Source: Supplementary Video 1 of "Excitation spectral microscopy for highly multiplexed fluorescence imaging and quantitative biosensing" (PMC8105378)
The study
The authors image several spectrally overlapping fluorophores through one fixed emission band by rapidly scanning the excitation wavelength from a white lamp, then computationally separating the labels at each pixel.

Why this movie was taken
It is the live six-target demonstration. An untreated live COS-7 cell carries LipidSpot 488 (lipid droplets), SYBR Green (mitochondrial DNA), Mito-PhiYFP (mitochondrial matrix), WGA-CF532 (cell membrane), LysoBrite Orange (lysosomes) and tdTomato-ER3 (endoplasmic reticulum). Wide-field; one six-target image per 0.8 s (eight frames at 10 fps). The first frame shows one magenta channel without a clock; the last shows a multicolour overlay stamped 48.8 s. The text gives no colour key for this movie; from label order and a related figure, probably magenta lipid droplets, green mitochondrial DNA, red mitochondria, blue membrane, cyan lysosomes, yellow ER (not certain). Time 0 is the time point of the still figure. Scale bar 10 µm.

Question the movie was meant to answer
How are the six labelled structures distributed in one living cell, and how do they move and change relative to one another over time?

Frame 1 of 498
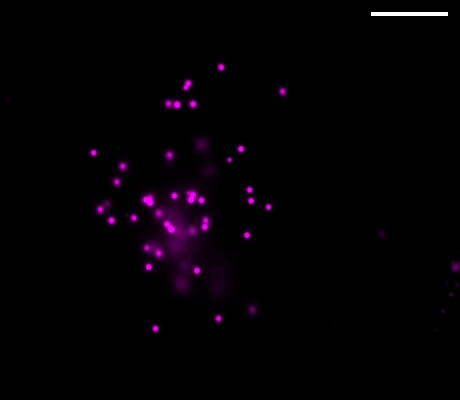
A COS-7 cell, a flat fibroblast-like line from monkey kidney, divides its metabolism among organelles that share one crowded cytoplasm. Its ER makes lipids and proteins and buds off lipid droplets, which store neutral fat; mitochondria burn fatty acids and carry their own DNA in nucleoids; lysosomes digest material from endocytosis and autophagy; and the plasma membrane encloses it all. In such cells motors carry organelles along microtubules, and the ER touches most of them at contact sites where lipid and calcium are exchanged. Labelling all six structures in one untreated cell lets the experiment ask which travel together and which move independently.

Only one target is shown so far, probably LipidSpot-stained lipid droplets, since the signal is confined to compact, round, separate bodies. The cell holds a modest fat store: about forty droplets, each appearing under 1 µm wide (blur enlarges the smallest), scattered over roughly 30 µm. Several sit in pairs or tight clusters near the middle, perhaps docked together or just overlapping in projection. The central haze is probably droplets above or below focus, where the cell is thicker. A few spots at the far edge likely belong to a neighbouring cell. One frame cannot show which droplets are moving.

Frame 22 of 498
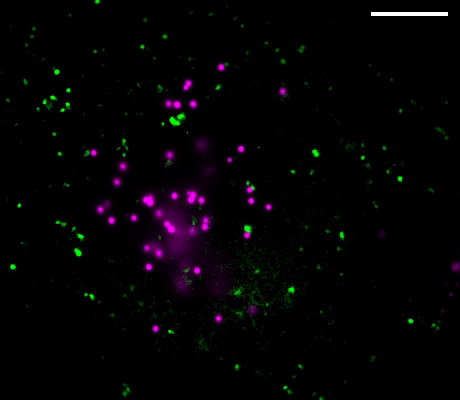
The cell scatters small bodies far more widely than its fat. The newly added target is probably LysoBrite-stained lysosomes: about eighty separate puncta of very unequal brightness spread across nearly the whole 60 µm field, well beyond the main droplet group. They form loose local groups rather than even rows, which suits acidic vesicles that move singly along microtubules better than mtDNA nucleoids, which elsewhere are strung along mitochondrial tubules. Without a mitochondrial label this is still a provisional choice.

The larger clump among the upper droplets may be several lysosomes crowded together. The grainy patch below the central droplets has no vesicle-like shape and is probably leftover signal from separating the dyes.

A few puncta touch droplets, where lysosomes might digest fat by lipophagy, but one projection cannot tell contact from chance overlap. The droplets have not moved at all, so this is probably the same time point with another label added. Since puncta also reach toward the far-edge droplets, my assignment of those to a neighbouring cell is less secure.

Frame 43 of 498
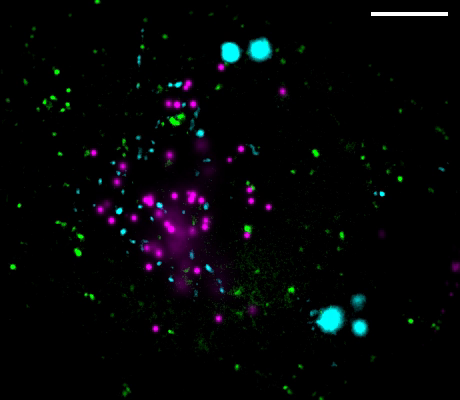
The cell's mitochondrial genome appears as small puncta concentrated around the fat store. The added target is probably SYBR Green-stained mtDNA: about fifty bodies of roughly 0.5 µm, several in short rows, as expected of nucleoids spaced along mitochondrial tubules. That spacing is known to let respiratory subunits be made locally throughout the network. They keep apart from most of the scattered lysosomes, which argues against widespread mitophagy at this moment.

Five much larger bodies, roughly 1–3.5 µm across and filled to saturation, sit apart in two groups. If the dye reports DNA there too, they hold far more of it than any nucleoid, so they could be engulfed fragments of dead cells or attached debris; dye concentrated in swollen vesicles is also possible. No nucleus-sized area stains, although such dyes generally label nuclear DNA too unless loaded lightly (PMC6143240). Micronuclei glowing this strongly beside an unstained nucleus would be surprising.

Droplets and lysosomes have not moved, so this is still a layer-by-layer display of one moment.

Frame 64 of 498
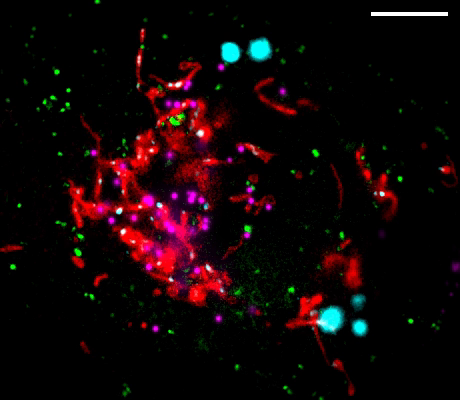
The cell keeps most of its mitochondria as a dense, branched mass around the fat store, with isolated tubules farther out, some over 5 µm long. The added target is probably Mito-PhiYFP in the matrix. Branching and continuity fit ongoing fusion, though out-of-focus overlap could merge separate tubules in the thick centre.

The matrix label fixes the identity of the earlier layers. Nearly all the small nucleoid-like puncta, about 98%, lie on matrix, where random placement would put about a third, and they are often spaced along one tubule. The widely scattered lysosomes lie almost entirely off it. One exception to this separation stands out: the long upright tubule at the upper edge of the mass carries nucleoids both in its tip and in its shaft, and a small lysosome sits on the thin stretch between them, a position where mitochondria elsewhere may divide.

The five large bodies lack matrix signal, although mitochondria abut the largest. Many droplets touch or overlie mitochondria, which would suit fatty acid transfer, but crowding alone could do this. The earlier targets have not moved, so this is still one moment.

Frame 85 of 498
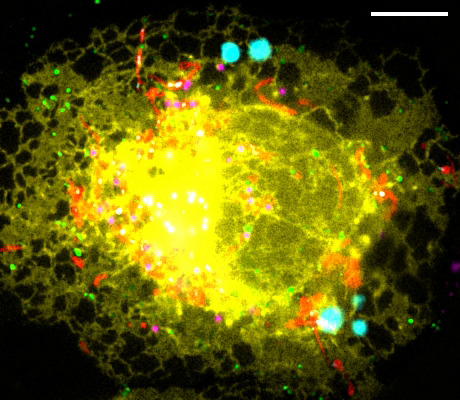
The cell's ER reaches nearly everywhere the other organelles lie, changing form with location. The added target is probably tdTomato-ER3. Near the edge, tubules join at three-way junctions around gaps of about 1–4 µm, while smoother stretches are probably sheets or tubules too dense to resolve. Tubules suit a thin periphery and organelle contacts; sheets elsewhere favour protein synthesis.

A dim oval about 20 µm across, rimmed by brighter ER, is probably the nucleus, with the crossing lines envelope folds or overlying ER. Most droplets and mitochondria therefore crowd to one side of it, within the brightest ER, perhaps near the centrosome. Display saturation there hides individual contacts.

The five large bodies lie outside the nucleus. Because the oval itself shows no SYBR Green signal, micronuclei, which should stain no better than their parent nucleus, are an unlikely explanation; engulfed or attached debris fits better. The far-edge droplets fall beyond this ER's visible border, again favouring a neighbouring cell. The earlier targets have not moved, so this is still one moment.

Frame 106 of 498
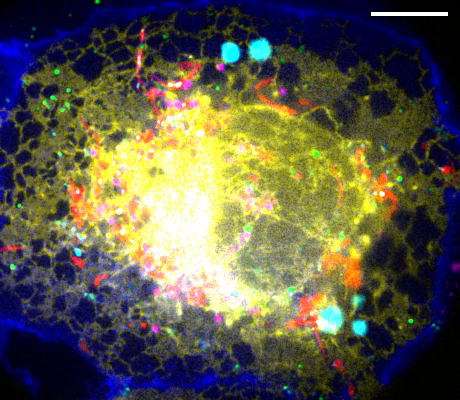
The cell's plasma membrane closes around the organelles, and all six targets are now shown. WGA, which binds sialic acid and N-acetylglucosamine on surface glycoproteins, marks a bright border where membrane is probably seen edge-on or folded, and a fainter sheet through the ER's gaps. Those gaps are therefore cytoplasm under membrane, not holes in the cell. In places the border lies 1–3 µm beyond the last ER tubules, leaving a thin, organelle-poor margin.

WGA is also strong beside the nucleus, over the crowded organelles. Some may be endocytosed lectin in recycling endosomes or near the Golgi, but out-of-focus membrane over thick cytoplasm could add to it. Several lysosomes on the lower left now overlap WGA while the upper-left cluster shows little, which would suit uneven endocytic delivery.

The far-edge droplets fall just outside this border, strengthening the neighbouring-cell reading; the five large bodies project inside it. The earlier targets have not moved, so this is still one moment.

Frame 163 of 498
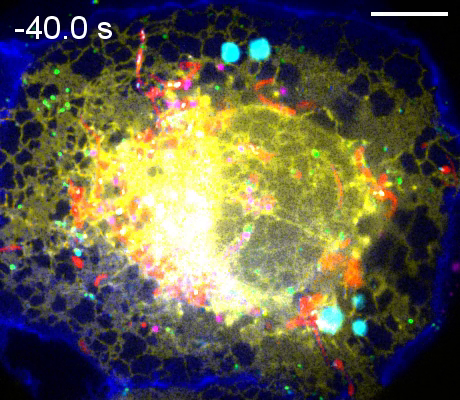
With the clock running, the cell proves strikingly settled: over about 10 s its ER keeps nearly the same mesh, with the same tubules, junctions and gaps, and only small shifts along their edges. In other cells motors pull ER tubules out, junctions slide and atlastin fuses membranes, so a peripheral network can be rebuilt within minutes; here tension across existing junctions seems to be holding the mesh in place. Apparent flicker of faint strands between single images is no larger than image noise, so I would not call it remodelling.

Droplets, the five large bodies and the cell border hold position, and most mitochondria do too. Lysosomes move more, though by little more than their own width, which suits tethering or crowding with only brief transport. One WGA-overlapping lysosome stays against the end of a short mitochondrion. This could be a contact site, since such contacts last tens of seconds elsewhere, but two slow neighbours would look the same. The small lysosome on the thin stretch of the upright mitochondrion also stays put, between a nucleoid-bearing tip and shaft that are still linked by weak matrix signal.

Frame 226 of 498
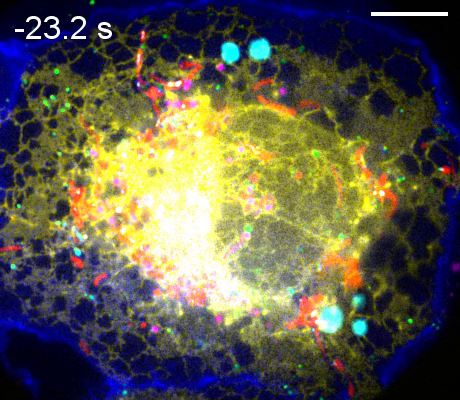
The cell goes on holding its membranes and organelles in place. Over these 17 s the ER mesh keeps its outline, and the bright strand that runs from the curved mitochondrion to the organelle mass is present throughout with steady contrast, so it is a lasting tubule or sheet edge, not new growth. The cell border, droplets and five large bodies do not move, which rules out drift or bulk cytoplasmic flow.

Lysosomes remain the exception, jostling within their small clusters. None makes a clear long run, but near the cell edge beyond the lower large bodies one bright lysosome still looks single and round. The WGA-overlapping lysosome still abuts its short mitochondrion, about 26 s after the clock began, with their centres a steady 1.2 µm apart. That persistence is compatible with a tether, but because both partners are nearly stationary it cannot separate tethering from simple proximity.

The tip and shaft of the upright mitochondrion stay linked by weak matrix signal beside their lysosome, with no sign of a break. Above the nucleus, the bend of the hooked mitochondrion thins a little.

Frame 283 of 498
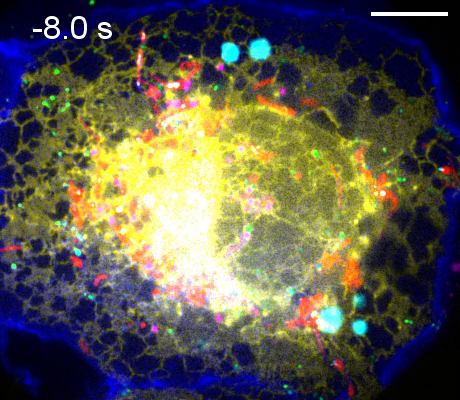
The cell begins to part a lysosome while its ER mesh stays in place. Near the edge beyond the lower large bodies, a bright, round lysosome starts to elongate after about −20 s and by −8.0 s is drawn out into two touching lobes. This may be one lysosome dividing or two clustered ones untethering. In HeLa cells lysosome tethers commonly last about a minute and usually end by untethering (PMC9437119). Display saturation earlier would have hidden a boundary between two bodies.

Above the nucleus, the matrix signal at the bend of the hooked mitochondrion falls from weak to almost none, leaving two segments apart. I would not call this fission, because the bend was faint from the start and may have tilted out of focus. The curled mitochondrion on the opposite flank keeps nearly the same length.

The bright ER strand by the mitochondrial mass and the gaps around the upper large bodies keep their places. The WGA-overlapping lysosome still abuts its short mitochondrion after about 42 s, and the upright mitochondrion's tip and shaft are still linked past their lysosome.

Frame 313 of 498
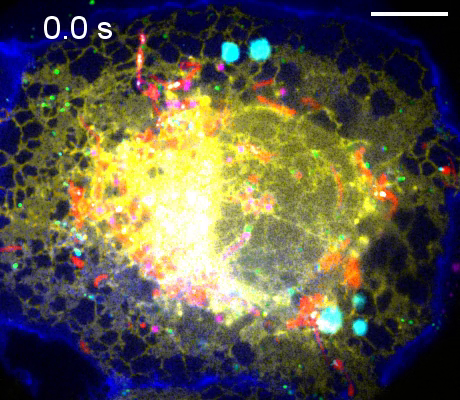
The cell now shows two local events against a stable layout. On the upright mitochondrion, the nucleoid-bearing tip draws about 0.4 µm back toward the shaft, and matrix signal on both sides of the lysosome between them brightens. The two halves are thus still one compartment or very close to it, and probably under changing tension: a motor letting go of the tip, or the neck shortening, would both pull it inward. ER strands reach the same spot. In HeLa cells ER marked every division site examined and lysosomes more than half of them (PMC8429648), so this is a place to watch.

Near the far cell edge, the elongated lysosome has become two bodies, whose centres move from about 0.5 to 0.9 µm apart by 0 s. One stays put while the other moves off, as expected if a motor pulls one of a pair.

Most of the ER mesh is unchanged; beside the outlying lysosome cluster a sheet corner at the rim of a large gap narrows toward a thin tubule. The loop-like mitochondrion at the top of the mass keeps its shape, and the WGA-overlapping lysosome still abuts its mitochondrion after about 50 s.

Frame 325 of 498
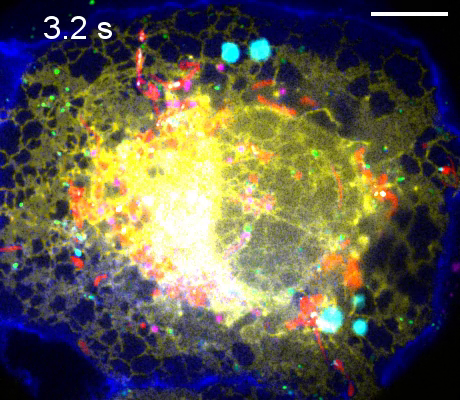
The cell probably divides a mitochondrion in these 3.2 s. On the upright tubule, the matrix signal linking tip and shaft is still strong at 0 s, then falls to roughly a fifth by 3.2 s, while the tip moves back away from the shaft. Loss of matrix continuity with the two ends separating is what fission would produce; the dynamin Drp1, which cuts mitochondria in other cells, is not labelled here. Defocus of a thin neck is still possible, but both ends stay bright and sharp.

The site fits known biology. A lysosome sits in the gap and ER strands meet there, like the three-way contacts that accompany division in HeLa cells (PMC8429648). SYBR Green signal reaches into the neck just before the break and nucleoids remain on both sides, so each piece keeps mtDNA.

The two lysosomes near the far cell edge continue to part, now more than 1.2 µm between centres. ER strands, droplets, large bodies and border stay in place, and the WGA-overlapping lysosome keeps its neighbour. Zero on the clock marks the still figure rather than a stimulus, so this is spontaneous division in an untreated cell.

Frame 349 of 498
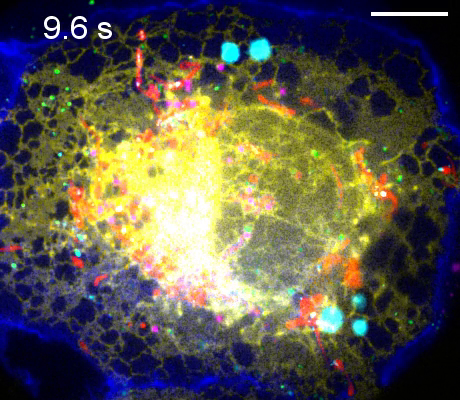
The cell completes the separation of its upright mitochondrion. By about 4 s the matrix signal just below the tip has dropped to near background, and it stays there through 9.6 s. The two ends recoil, opening the gap from about 0.5 µm at the closest approach to about 1.3 µm, and then move independently. That recoil suggests the neck had been under tension and strengthens the fission reading over a passing tilt out of focus. The lysosome stays in the gap without following either piece, so it is probably held by something else, perhaps the ER strands beside it.

Near the far cell edge, the travelling lysosome reaches about 2.1 µm from its former partner by 7 s and then stops: a short run of about 0.2 µm/s, slow for free motor transport, which would suit a pull against tethers or crowding.

The ER around them changes little. The gaps between the curved mitochondrion and the organelle mass do not fill in, and the strand on the far side of the nucleus was already there. The WGA-overlapping lysosome still abuts its mitochondrion after about 59 s; droplets, large bodies and border hold position.

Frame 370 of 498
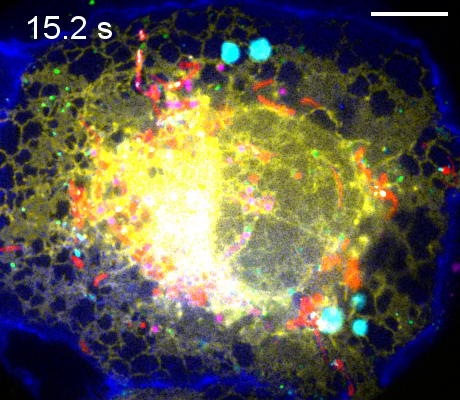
The two mitochondrial pieces move as separate bodies. From about 9 to 15 s the shaft's end, carrying a nucleoid, stretches back toward the lysosome in the gap, but the matrix signal below the tip stays near background and the pieces do not rejoin. Since the ends approach without restoring the link, division is a better explanation than a thin neck that wavers through focus. A nucleoid near the new end fits what is known elsewhere, where mtDNA often lies near ER-linked division sites, but the dye cannot show whether this DNA had just replicated.

The travelling lysosome near the far edge stays about 2 µm from its former partner, so its run has ended rather than reversed.

The ER mesh gives no matching event: gaps beside the curved mitochondrion and the strand leading to the organelle mass stay much as they were. The stubby mitochondrion just outside the nucleus keeps its length of nearly 3 µm. The WGA-overlapping lysosome still abuts its mitochondrion at about 65 s, and droplets and large bodies stay put.

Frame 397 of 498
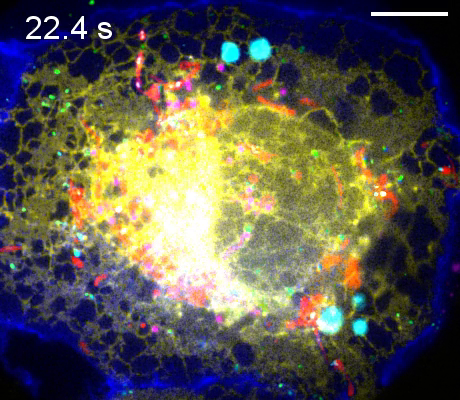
The shaft of the divided mitochondrion now pulls away again, and by about 22 s the gap to its former tip is roughly 1.6 µm, wider than just after the break. The tip hardly moves. Motor pulling or elastic recoil of the shaft could do this, and the pieces have now stayed apart for nearly 20 s. The lysosome remains between them in the same place, so it did not need to leave for the ends to part.

Elsewhere the cell is quiet. The ER arch outside the nucleus, the strand from the curved mitochondrion and the strand across the nucleus all remain traceable at their earlier positions, so none supports growth or loss of a tubule. The stubby mitochondrion beneath the arch makes no advance.

Most lysosomes jostle by less than their own width. The WGA-overlapping one still abuts its mitochondrion after about 72 s, its centre about 1.2 µm from that of its partner, which neither proves nor excludes a tether. Droplets, large bodies and border hold position.

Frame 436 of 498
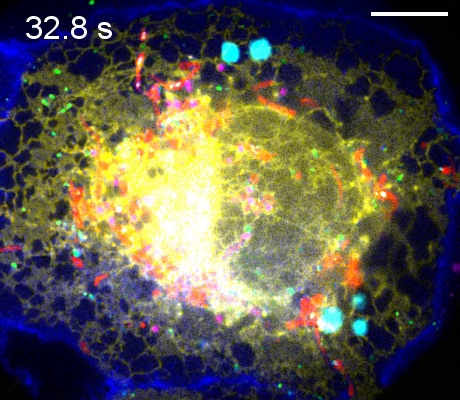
The cell keeps its divided mitochondrion apart and its ER in place. The gap between tip and shaft reaches about 1.7 µm by 29 s, with no matrix signal returning and the same lysosome lying in it. The strand from the curved mitochondrion to the organelle mass and the ER arch by the nucleus persist at nearly constant position and contrast, so they are stable features rather than tubules that come and go.

Lysosomes still do most of the moving. Just below the curved mitochondrion, two small ones come within about 0.5 µm at 27 s and by 32.8 s are again about 0.8 µm apart with a shallow gap between them. They were resolved as two before, so this is jostling of a pair, not lysosome fission.

The WGA-overlapping lysosome still abuts its mitochondrion after about 82 s, but its WGA signal relative to LysoBrite begins to fall from about 27 s. The WGA-rich and acidic parts may be separating, or movement between successive excitations may be disturbing the dye separation. Droplets, large bodies and cell border hold position.

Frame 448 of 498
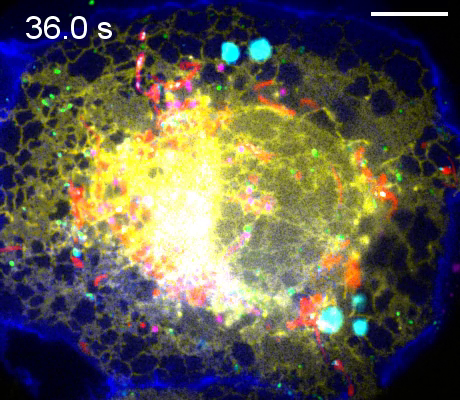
The cell brings two small lysosomes close together below the curved mitochondrion. Their centres move from about 0.8 to 0.4 µm apart between 34.4 and 35.2 s, so they form one short, continuous bar and by 36.0 s a compact body. Lysosomes elsewhere make tethers that usually end in separation and rarely in fusion (PMC9437119); overlap or rotation toward the viewing axis could look identical. The pair has approached and parted before, which favours jostling within a confined space.

Above the nucleus, the upper mitochondrial segment curls back toward the longer one and faint matrix signal returns at the bend by 36.0 s, restoring part of the original hook. That reversal favours flexing or tilting over fission here, in contrast to the upright mitochondrion, whose tip and shaft have shown no returning link since their break.

The WGA-overlapping lysosome still abuts its mitochondrion after about 86 s. The ER arch, droplets, large bodies and border hold position.

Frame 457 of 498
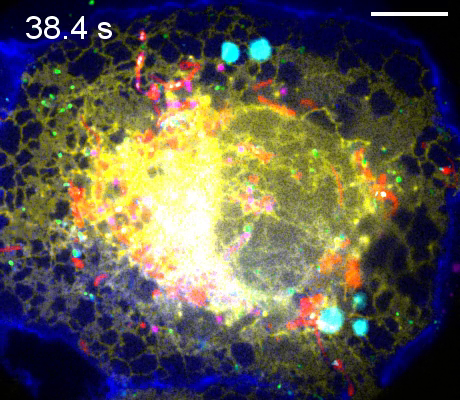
The two small lysosomes below the curved mitochondrion separate again, so their compact shape at 36.0 s was probably contact or overlap rather than lasting fusion. They are still only about 0.4 µm apart at 36.8 s, then about 0.8 µm at 37.6 s, with a clear gap by 38.4 s. Repeated approach and separation over a few seconds would suit jostling in a shared pocket of ER, or short opposing motor pulls. A brief kiss-and-run contact remains possible, but no content exchange can be seen.

Above the nucleus, the mitochondrial hook opens again: faint matrix signal still bridges the bend at 37.6 s and is nearly gone at 38.4 s. Because the link comes and goes, bending or tilting through focus is more likely than new fission.

The ER arch and the strand near the curved mitochondrion stay where they were. The divided upright mitochondrion remains in two pieces, the WGA-overlapping lysosome keeps its mitochondrial neighbour, and droplets, large bodies and border stay put.

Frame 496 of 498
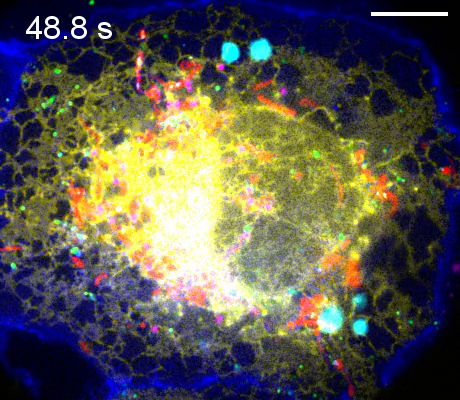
The cell ends the movie with its layout almost unchanged and two lasting local changes. The upright mitochondrion is still in two pieces: its matrix link has stayed near background since about 4 s, the ends lie roughly 1.6 µm apart, and the lysosome still sits between them. Some 45 s without recovery, while both pieces stay in focus and shift separately, makes fission the best reading. The lysosome that left its partner near the far cell edge also remains about 2 µm away.

The two small lysosomes below the curved mitochondrion draw close again yet remain distinguishable, supporting jostling over fusion. The WGA-overlapping lysosome has kept its mitochondrial neighbour for about 98 s, compatible with tethering or shared confinement. It has shifted slightly sideways, and its WGA signal is weaker relative to LysoBrite than before.

The ER strands by the curved mitochondrion and across the nucleus, and the arch beside the nucleus, are all still there, as they were at the start. Droplets, large bodies and border have barely moved. Most organelles are thus held in place over this time, within a persistent ER mesh, while single lysosomes and mitochondria change.

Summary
The cell runs fat storage, respiration, digestion and membrane synthesis in one shared cytoplasm, and over about 98 s (−49.6 to 48.8 s) it held most of this layout still while one mitochondrion probably divided. Before the clock appears, the targets are added one by one. They show mitochondria and many droplets crowded beside the nucleus, scattered probable lysosomes, nucleoids along mitochondria, and ER reaching nearly to the plasma membrane.

From about −8 s the tip of an upright mitochondrion drew toward its shaft; after 0 s the matrix link between them fell away, reaching near background by about 4 s and not returning. The ends parted to about 1.7 µm, each keeping nucleoids, with a lysosome and ER strands at the gap. Near the cell edge a lysosome elongated from about −20 s and resolved into two bodies, one moving about 2 µm away by 7 s. A hooked mitochondrion opened, partly closed near 36 s and opened again, which favours flexing. Two small lysosomes met at 36.0 s and parted by 37.6 s. Isolated droplets moved by no more than about 0.1 µm, and the ER mesh kept most of its tubules and gaps, with only local change.

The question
The movie answers this partly. Distribution is fairly clear: frames 1–106 build the map, with about 98% of small nucleoid puncta on mitochondria, droplets mostly among mitochondria, lysosomes widely scattered and almost entirely off the matrix, and ER mesh around them. Relative motion is clear at the periphery in frames 128–496. Lysosomes change position most, though typically by only 0.1–0.3 µm and in a few cases 1–2 µm; mitochondria flex and one probably divides; ER, droplets and border are the most stable.

The central mass is saturated, so contacts and motion there stay hidden. Projection cannot separate tethering from proximity, and the movie is too short to exclude slower or rarer transport. The lysosome and nucleoid identities are my inference from position on the matrix label and reverse the suggested key.

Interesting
1. The upright mitochondrion breaks where a lysosome and ER strands already lie, and a nucleoid reaches the neck just before the break. In HeLa cells ER marked every division examined and lysosomes 43 of 73 (PMC8429648). I am fairly confident of the fission and unsure of the lysosome's role, since this is one event. Labelled Drp1, ORP1L or Rab7 mutants, photoactivation of matrix in one half and a count of many divisions would test it.

2. One lysosome abuts the same short mitochondrion for about 98 s. Its WGA overlap weakens relative to LysoBrite from about 27 s, while the other, outlying lysosome cluster carries little WGA from the start. This could mean tethering, and separation or uneven delivery of endocytosed WGA. My confidence is low, because motion between sequential excitations could alter unmixing. Rab7 mutants that prolong contacts, WGA pulse-chase and 3D imaging would test it.

3. Five large bodies carry strong probable SYBR Green signal outside an unstained nucleus and stay put; mitochondria abut the largest. Engulfed or attached DNA-rich debris, or dye-filled vesicles, fit better than micronuclei. Their presence is certain, their identity is not. DNase treatment after fixation, lamin and LAMP1 staining, and single-dye controls would separate these.

